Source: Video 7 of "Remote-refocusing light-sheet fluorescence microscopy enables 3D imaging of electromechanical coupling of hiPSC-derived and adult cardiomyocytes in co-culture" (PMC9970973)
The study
The authors place adult rat left-ventricle cardiomyocytes on top of a layer of cardiomyocytes derived from human induced pluripotent stem cells (hiPSC-CM). They image calcium in 3D with a light-sheet microscope that refocuses remotely, without moving the sample, and test the effects of co-culture time and of para-nitroblebbistatin, a myosin inhibitor that blocks contraction.

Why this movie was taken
It shows a live co-culture after 1 day, without the inhibitor and without electrical pacing. Both cell types are loaded with the calcium indicator Fluo-4 (brighter when calcium rises). Only this channel is shown, as one panel labelled YX: a maximum intensity projection along z. Colour codes height above the coverslip, not calcium: cyan is 0 µm, through blue and magenta to red at 30 µm (bar at right). Brightness carries the Fluo-4 signal. Volumes were taken at 4 per second; the clock runs from 0.0 to 14.5 s. Playback is 2× real time. Scale bar 20 µm.

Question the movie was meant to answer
How does calcium behave over time in the adult cell and in the hiPSC-CM around and beneath it when no stimulus is applied, and how do the two compare?

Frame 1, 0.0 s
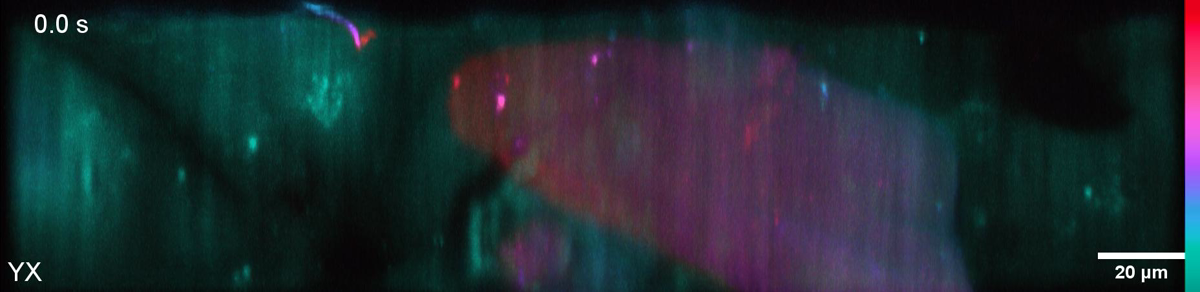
Two heart muscle cells of very different maturity share this dish. One adult rat ventricular myocyte, large and elongated with a blunt end, lies tilted over a thin layer of hiPSC-CM: its blunt end sits near the top of the imaged depth and its body slopes down toward the layer, which hugs the coverslip.

In both types, an action potential opens L-type calcium channels, and the entering calcium triggers release from the sarcoplasmic reticulum; SERCA and the sodium–calcium exchanger then clear it. Healthy adult ventricular myocytes hold a stable resting potential and usually wait for a stimulus, whereas hiPSC-CM commonly fire on their own. With no pacing, the movie asks whether each cell shows calcium transients, and whether they coincide, as they might if gap junctions had formed after one day. Contraction is not blocked, so shortening could also show.

At this moment both cells look near rest. Fluo-4 is dim and fairly even along the adult cell, with no wave front, and low across most of the layer, although one frame cannot establish a baseline. The steadier-looking bright specks and the lacy patch in one hiPSC-CM are probably dye trapped in organelles. At four volumes per second, brief calcium sparks could be missed.

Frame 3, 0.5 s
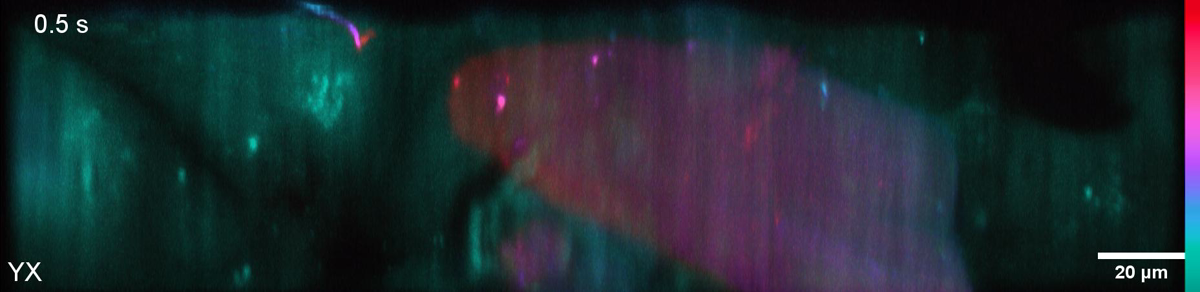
Neither cell type fires during this half second. Fluo-4 stays dim and even along the adult myocyte, with no wave front, and its blunt end and edges hold their position, so it neither releases calcium on a large scale nor shortens. A whole-cell transient in adult rat myocytes typically lasts a few hundred milliseconds, so one would probably have shown at this volume rate. The cell is therefore probably sitting at its stable resting potential, with SERCA and the sodium–calcium exchanger balancing any small leak.

The hiPSC-CM layer also shows no change beyond frame-to-frame flicker. This is less informative, because the pause between spontaneous beats in these cells often lasts a second or more. They could be between beats or not beating at all.

The bright specks and the lacy patch persist with little change, which fits trapped dye better than calcium sparks, which fade within tens of milliseconds.

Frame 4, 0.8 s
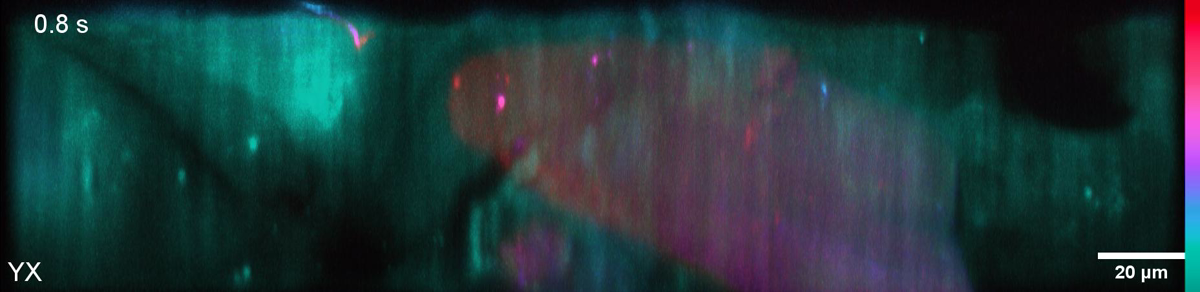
The hiPSC-CM layer fires spontaneously while the adult myocyte on top shows no clear response. Fluo-4 jumps between two volumes, most strongly in the area holding the lacy patch and more weakly beside and beneath the adult cell. The quiet before this was therefore a pause between beats. A rise this broad and fast fits an action potential opening L-type channels and triggering store release. Its appearance across the layer within one volume suggests gap-junction coupling, though four volumes per second cannot show who led.

The adult cell looks tinged by low-lying signal, most likely the layer brightening beneath it in the projection. Its raised blunt end barely brightens and its outline holds, so there is no sign yet that the layer's beat excites it.

An isolated bright speck in the firing area stays constant, supporting trapped dye. The lacy patch is swamped by a wider rise, so it probably lies within a calcium-responsive, perhaps perinuclear, region.

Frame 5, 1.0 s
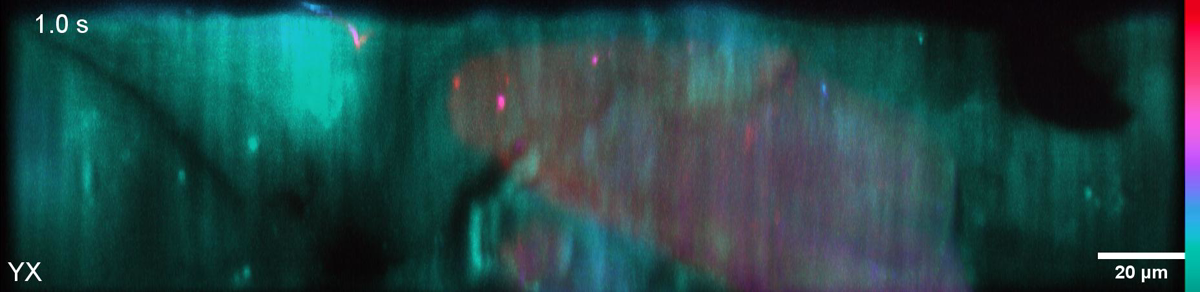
The hiPSC-CM are still raising their cytosolic calcium a quarter of a second after the beat began, and the layer starts to contract. Fluo-4 brightens further across the layer, and cytoplasm that looked unresponsive one volume ago joins in. Part of this apparent spread is probably scan order: at 0.8 s the rise faded away in the same direction in every cell, as expected if the layer fired together while its planes were imaged in turn. Areas already lit keep rising too, so release is also genuinely slow. hiPSC-CM have few T-tubules, and in a model of such cells the centre lags the periphery by about 100 ms (PMC5808345).

A low-lying speck beside the adult cell's lower end has slid about 0.3 µm toward its blunt end, probably pulled by shortening hiPSC-CM. Specks near the lacy patch hold still, so contraction is not equally visible everywhere.

The adult myocyte shows no clear transient. Low-lying signal shows through its body, but its own higher-lying signal rises only about 4%, little more than in a small high-lying fragment beside it, so scattered light from the layer could explain it.

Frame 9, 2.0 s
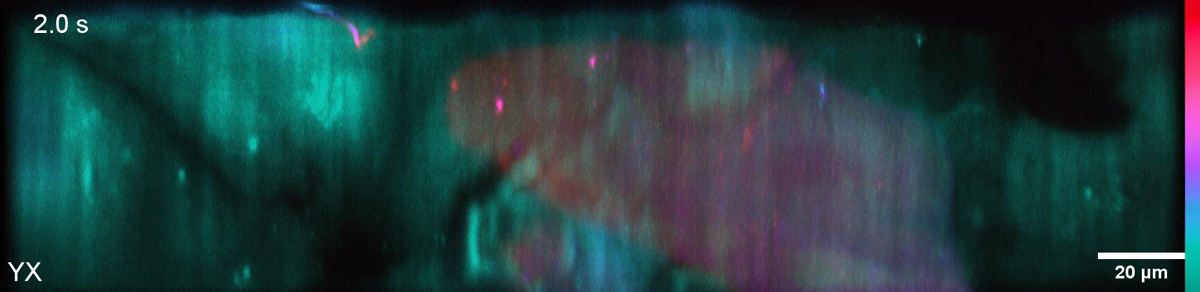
The hiPSC-CM reach the top of their calcium transient and begin to clear it, while their contraction peaks and moves the adult cell. Around the lacy patch Fluo-4 tops out near 1.25–1.5 s and has lost about half its rise by 2.0 s. A decline this slow fits limited SERCA and sodium–calcium exchanger capacity in immature cells.

Two oval regions flanking the patch peak near 1.5 s and stay bright while the cytoplasm around them dims. They are probably nuclei: in human stem-cell-derived ventricular myocytes nuclear calcium rises and decays later than the cytosol, because it enters by diffusion (PMC6466844).

The low-lying layer speck beside the adult cell's lower end slides nearly 0.9 µm toward the blunt end by 1.75 s, so hiPSC-CM there are contracting shortly after peak calcium. The adult myocyte's blunt end and specks shift the same way about a quarter second later, together and by roughly 0.7 µm in all, without clear shortening. That order favours a passive tug over drift. The adult cell's higher-lying signal peaks only about 5% above rest, close to the change in the high-lying fragment beside it, so it shows no clear transient of its own.

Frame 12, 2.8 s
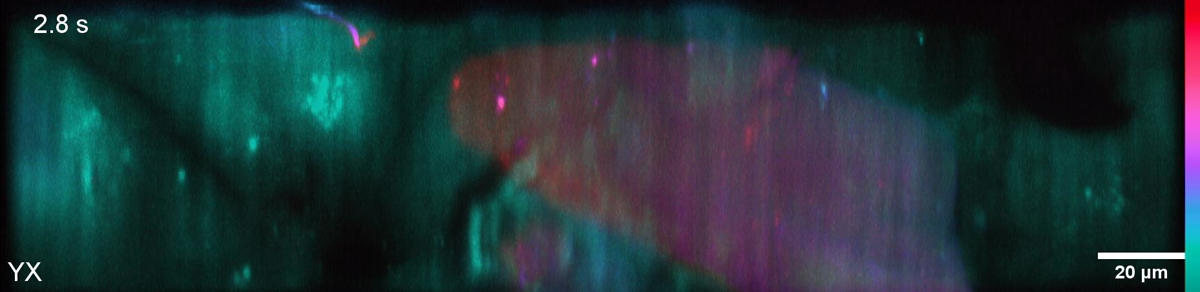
The hiPSC-CM are part-way through calcium removal, and their decline slows as it goes. Around the lacy patch Fluo-4 drops most in the first quarter second and keeps sinking, with about a quarter of its rise still left at 2.8 s, as expected when SERCA and the sodium–calcium exchanger slow with falling cytosolic calcium. Two seconds after the upstroke the transient is unfinished, already far longer than is typical of an adult rat myocyte.

The probable nuclei fade too, trailing the cytoplasm, which fits drainage by diffusion. The lacy patch keeps its shape and stands out again, but its lobes are now clearly brighter than before the beat, so that compartment does not behave as inert trapped dye.

The adult myocyte stays without a clear transient. The low-lying glow across its body fades with the layer and its own higher-lying signal falls back to within about 2% of rest, supporting the view that the glow came from hiPSC-CM beneath it. Its specks and blunt end return together as the layer speck beside its lower end slides back, which fits passive recoil as the layer relaxes.

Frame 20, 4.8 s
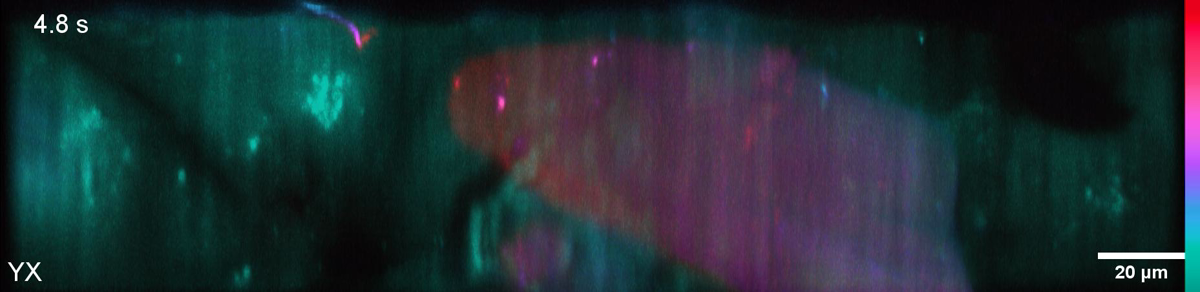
The hiPSC-CM complete their return to diastole and then stay quiet. Fluo-4 keeps sinking around the lacy patch and elsewhere in the layer, mostly before about 3.5 s, then almost levels off, so the transient lasts about three seconds. Slow SERCA and exchanger activity at low calcium probably sets the tail, with calcium coming off the dye perhaps adding to it.

No second beat appears by 4.8 s, so the interval since the last upstroke already exceeds four seconds. Such slow pacing probably reflects gradual diastolic depolarization toward threshold, driven in hiPSC-CM by weak IK1, the funny current and exchanger current.

The cytoplasm around the lacy patch settles within about 10% of its starting level, yet the patch stays about 30% brighter than before the beat. It has probably taken up calcium and held it, as mitochondria or reticulum might, although dye moving into it would look similar.

The adult myocyte shows no transient: its own higher-lying signal stays even, within about 2–3% of its start, and its blunt end and specks now hold still, as expected over a relaxed layer.

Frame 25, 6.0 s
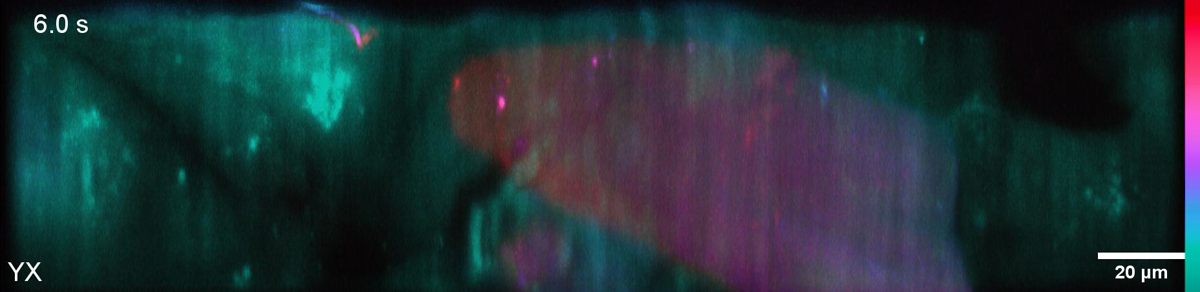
The hiPSC-CM begin a second spontaneous beat after a long, quiet diastole. Fluo-4 around the lacy patch stays flat from 4.8 to 5.8 s, then jumps within one volume, about 5.2 s after the first upstroke was seen. The lack of a calcium ramp beforehand fits a membrane drifting slowly to threshold and then firing, though Fluo-4 does not report voltage.

The rise occupies a strip that runs through several cells, from the lacy patch to the layer under the adult cell's upper border and beyond, and stops at a nearly straight edge that ignores cell boundaries. This is best explained by the layer firing almost together late in the scan, after the other planes had already been imaged. The dim region with the isolated speck lies beyond that edge, so its silence says nothing about spread within the cell, and the patch area cannot be called the leader.

The adult myocyte shows no transient, with nearly even higher-lying signal and its outline holding still.

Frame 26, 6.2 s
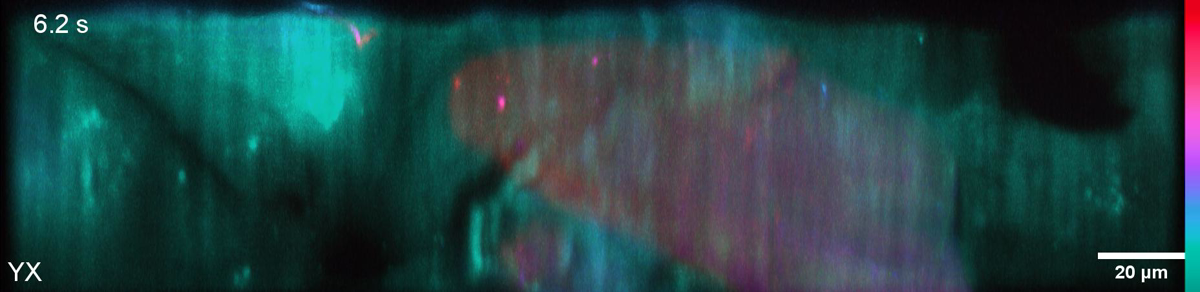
The second beat now shows throughout the hiPSC-CM layer. Within one volume, Fluo-4 fills the cytoplasm around the lacy patch and swallows its lobes, and all the cytoplasm that lay beyond the straight edge at 6.0 s lights up together, including the region with the isolated speck and the layer beneath most of the adult cell. That filling-in is mainly the scan catching up with a beat that had already started. Cells that were already lit also brighten further, so calcium is still being released, with inward spread from near the membrane probably slowing the rise.

No order of firing can be read from this. In coupled hiPSC-CM sheets an action potential usually crosses such distances in milliseconds, and the shared onset here fits tight electrical coupling within the layer.

The adult myocyte again shows no clear transient. Low-lying signal from the layer shows through its body, but its own higher-lying signal rises only about 2%, and its blunt end and specks have not visibly shifted. A second beat without a clear response makes effective electrical coupling to it less likely, though it does not rule out weak junctions.

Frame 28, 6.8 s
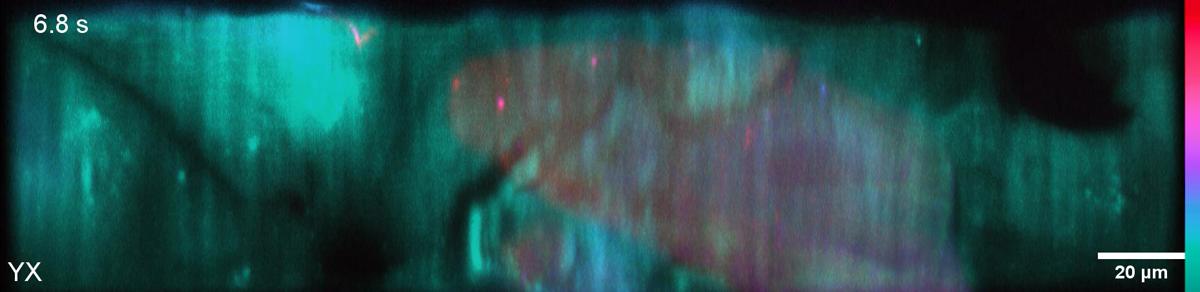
The hiPSC-CM carry the second beat up to its peak. Around the lacy patch, Fluo-4 widens mostly by 6.5 s and changes little by 6.8 s, so release and removal are probably nearly balanced about three quarters of a second after the upstroke, much as in the first beat. The depth coding there also shifts slightly upward, suggesting that calcium has risen through more of the cell's thickness. The patch itself is at display saturation, which hides any further rise.

Beneath the adult cell, low-lying signal keeps climbing through 6.8 s. A round-edged hiPSC-CM near its upper border brightens strongly, while an oval spot farther along rises less than its surroundings, with the same timing. That spot is probably a nucleus, since a membrane dye in the companion recording of these cells shows a ring of puncta around it.

The layer is contracting again: the low-lying speck beside the adult cell's lower end has slid about 0.7 µm toward the blunt end. The adult cell itself has barely begun to move, and its higher-lying signal is only about 5% above its pre-beat level, so neither a clear transient nor active shortening is visible.

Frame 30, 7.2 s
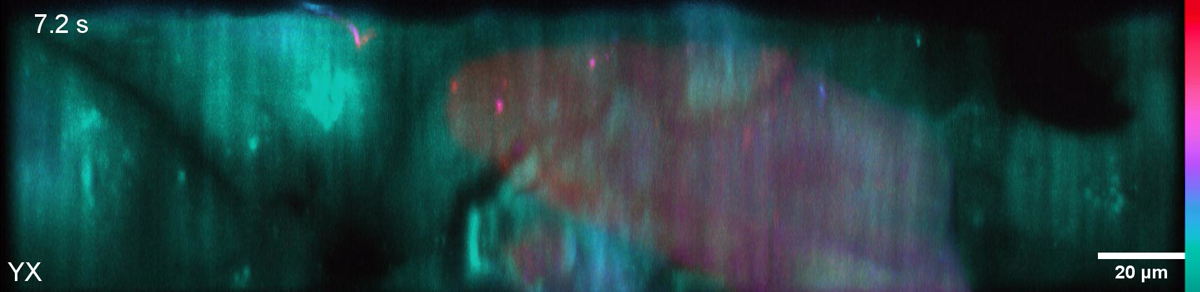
The hiPSC-CM pass their peak and start clearing calcium, just under one second after the second upstroke, which is close to the timing of the first beat. Fluo-4 around the lacy patch falls in both volumes, and the patch's jagged outline re-emerges as the cytoplasm around it dims. SERCA and the sodium–calcium exchanger now probably outpace release. The higher-lying signal there fades early too.

The two oval regions flanking the patch again peak late and stay bright while their surroundings dim, and this repetition strengthens their reading as nuclei filling and draining slowly.

The layer's contraction peaks near 7.0 s at the speck beside the adult cell's lower end, and the adult cell's blunt end and specks follow by 7.2 s, shifting together by about half a micrometre or slightly more. Active shortening should draw the blunt end inward, but it moves outward with the rest of the cell, so a passive tug is more likely. The adult cell's higher-lying signal remains about 5% above its pre-beat level, no more than scattered layer light could give, so it shows no clear transient of its own.

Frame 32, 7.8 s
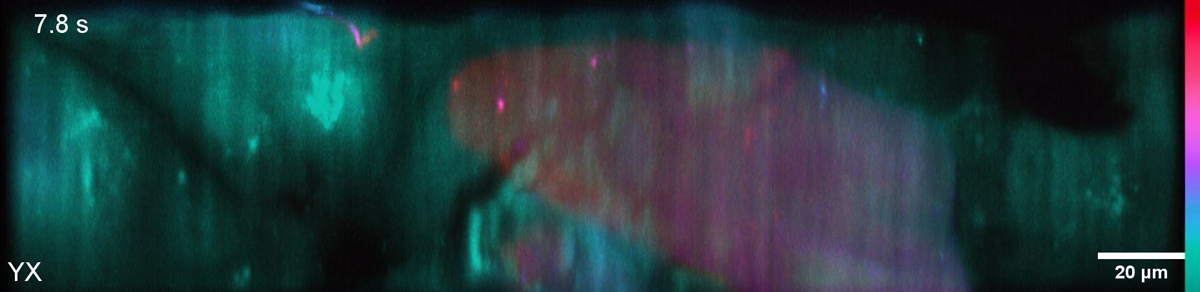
The hiPSC-CM keep clearing calcium from their second beat, and by about 1.8 s after the upstroke they are well into relaxation but not yet at rest. Cytoplasmic Fluo-4 around the lacy patch falls in both volumes, apparently more in the first, and the patch's cleft and lobes reappear. This repeats the first beat's decline, so slow SERCA and exchanger removal looks like a stable property of these cells. The probable nuclei now dim too, though they remain brighter than the cytoplasm beside them.

The adult myocyte still shows no transient of its own. The round-edged patch beneath its upper border and the glow lower down fade with the layer, but its own higher-lying signal stays about 4% above its level before the beat, an incomplete return that a purely scattered glow would not leave. By 7.8 s its blunt end, nearby specks and a speck farther along its body have all shifted back the same way, recovering much of their displacement. Such a shared shift is movement of the cell rather than shortening, probably passive recoil as the layer relaxes.

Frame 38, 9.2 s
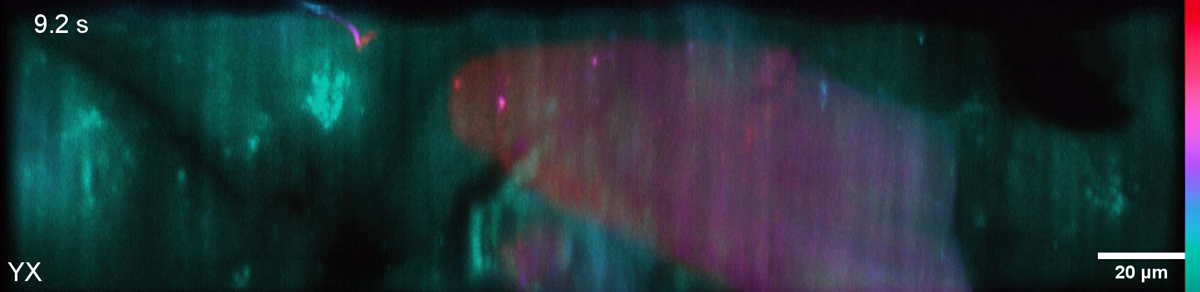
The hiPSC-CM drain the last of the second beat's calcium and settle back into diastole. Cytoplasmic Fluo-4 around the lacy patch falls gradually, mostly before about 8.8 s, then changes little, so the tail again ends roughly three seconds after the upstroke. Two beats with the same long tail suggest that removal slows as cytosolic calcium nears rest, probably through limited SERCA and exchanger activity. The probable nuclei no longer stand out clearly, as expected once their calcium has equilibrated with the cytosol. The floor is slightly higher than before this beat.

The lacy patch keeps its lobes and its gaps sharpen as the surrounding cytoplasm empties. Fainter lobes now show beside the isolated speck, so more of the organelle network is holding signal.

The adult myocyte shows no transient. The last low-lying glow beneath its upper border fades with the layer, but its own higher-lying signal has not fallen back and even edges up, to about 7–8% above its level at the start. Its blunt end and specks barely move. No third beat has begun; if the first interval of about 5.2 s repeats, it would come near 11 s.

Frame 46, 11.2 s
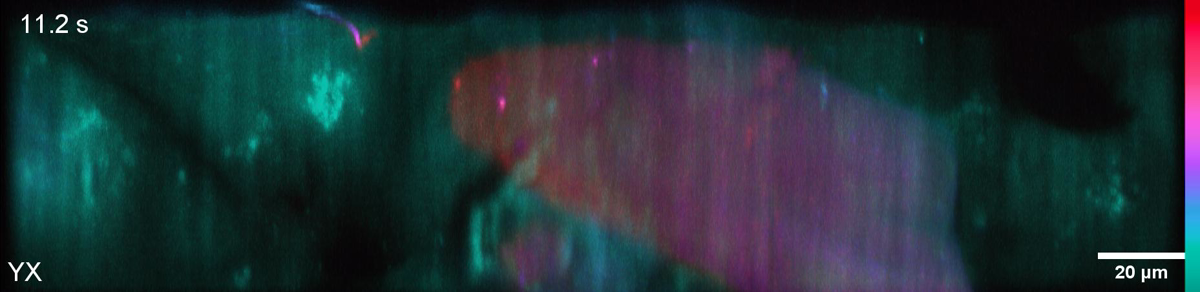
The hiPSC-CM stay in diastole, and their third beat has not begun by 11.2 s. About 5.2 s have passed since the second upstroke was seen, matching the first interval, so the pause is now at least as long, give or take one volume. That is too small a difference to call the rhythm irregular. Cytoplasmic Fluo-4 around the lacy patch stays flat apart from flicker, with no calcium ramp or local release large enough to see. A slow membrane drift to threshold would look like this; release feeding exchanger current can also trigger hiPSC-CM beats (PMC5808345), but any here is too small or brief to catch.

The lacy patch keeps its shape and stays about 30% brighter than at the start, so its gain after the first beat is lasting.

The adult myocyte shows no wave or transient, and its blunt end and specks hold still, which fits the view that its earlier shifts were imposed by the beating layer. Its higher-lying signal nevertheless creeps up by another 2% or so with no beat, so scattered layer light cannot be the cause. Resting calcium may be rising, or the dye may be changing under illumination.

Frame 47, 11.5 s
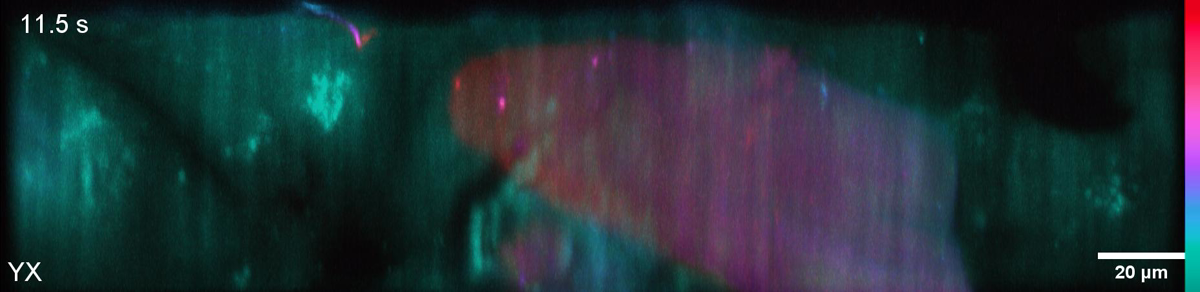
The hiPSC-CM are still in diastole, with no third upstroke by 11.5 s. The pause since the second upstroke was first seen is now about 5.5 s, roughly one volume longer than the first interval. That is not evidence of an irregular rhythm: the second upstroke appeared in only part of its volume, so it began late in that scan, and the two intervals may still turn out nearly equal. Cytoplasmic Fluo-4 around the lacy patch shows no change beyond flicker, unlike the obvious one-volume jumps that opened both earlier beats.

The lacy patch and neighbouring specks keep their shape, so no release is visible around them. The adult myocyte also shows no wave or transient, and its blunt end and specks stay in place, as expected for a cell with a stable resting potential over a relaxed layer.

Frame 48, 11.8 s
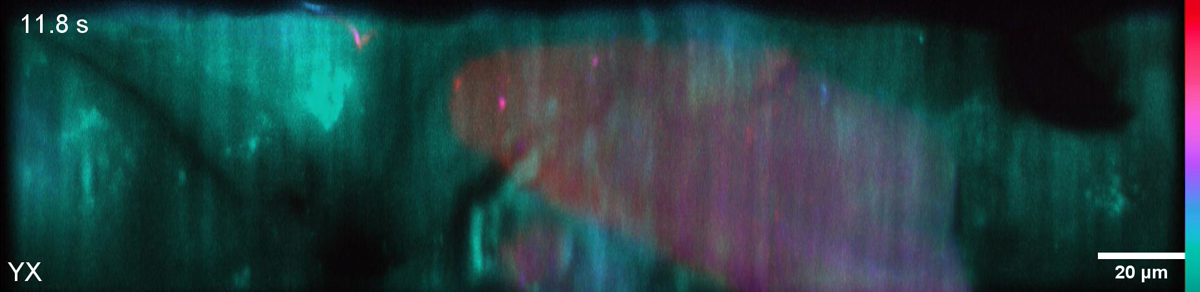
The hiPSC-CM fire their third spontaneous beat, between 11.5 and 11.8 s, with one volume taking them from a flat diastole to a strong rise across the whole layer. This interval is about 5.7 s by frame count against roughly 5.2 s before. But the second upstroke began late in its scan and this one near the start of its own, so the true intervals are probably nearer 5.4 and 5.5 s and the rhythm looks regular, as far as two intervals can show.

Fluo-4 fills most of the lacy patch's cleft and climbs in the cytoplasm beside it, the layer beneath the adult cell's upper border brightens in the same volume, and the parts of the field imaged earlier in the scan have risen less. The grading again follows the scan rather than cell boundaries, which supports near-synchronous firing over a pacemaker at the patch.

The adult myocyte again shows no clear response: low-lying signal shows through its body, but its own higher-lying signal rises only about 2%, and its raised blunt end does not shorten.

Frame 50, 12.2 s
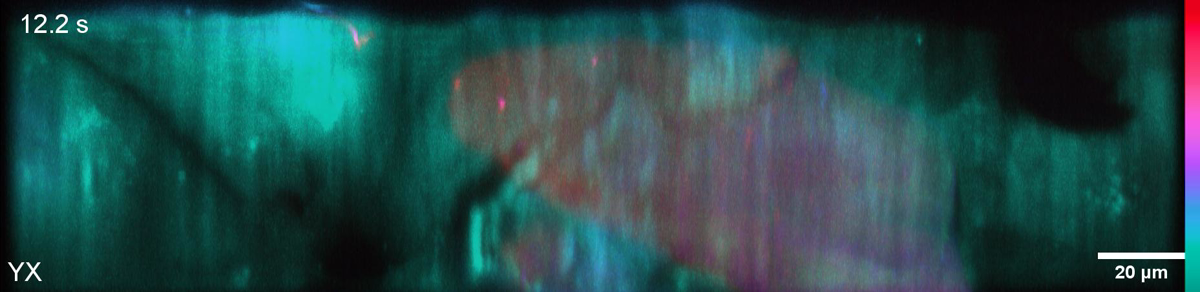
The hiPSC-CM approach the peak of their third beat. Around the lacy patch, Fluo-4 rises mostly in the first quarter second, erasing the lobes, then widens more slowly toward the region with the isolated speck. This fast-then-slow course matches the earlier beats and fits early release near the membrane followed by inward spread, with removal starting to offset it. The signal coding slightly higher above the coverslip beside the patch returns too, so calcium again probably fills more of the cell's thickness.

Beneath the adult cell, the round-edged hiPSC-CM keeps climbing through both volumes, while the oval spot farther along again brightens less than its surroundings, without a delay. The repetition fits a stable structure, most likely a nucleus.

The adult myocyte again shows no clear transient. Its blunt end is tinged by low-lying signal, while its own higher-lying signal rises by some 4–5% over its pre-beat level, as slightly as the high-lying fragment beside it. Its specks have moved little so far. A third beat has therefore not excited it visibly, although a very small calcium rise could hide within that change.

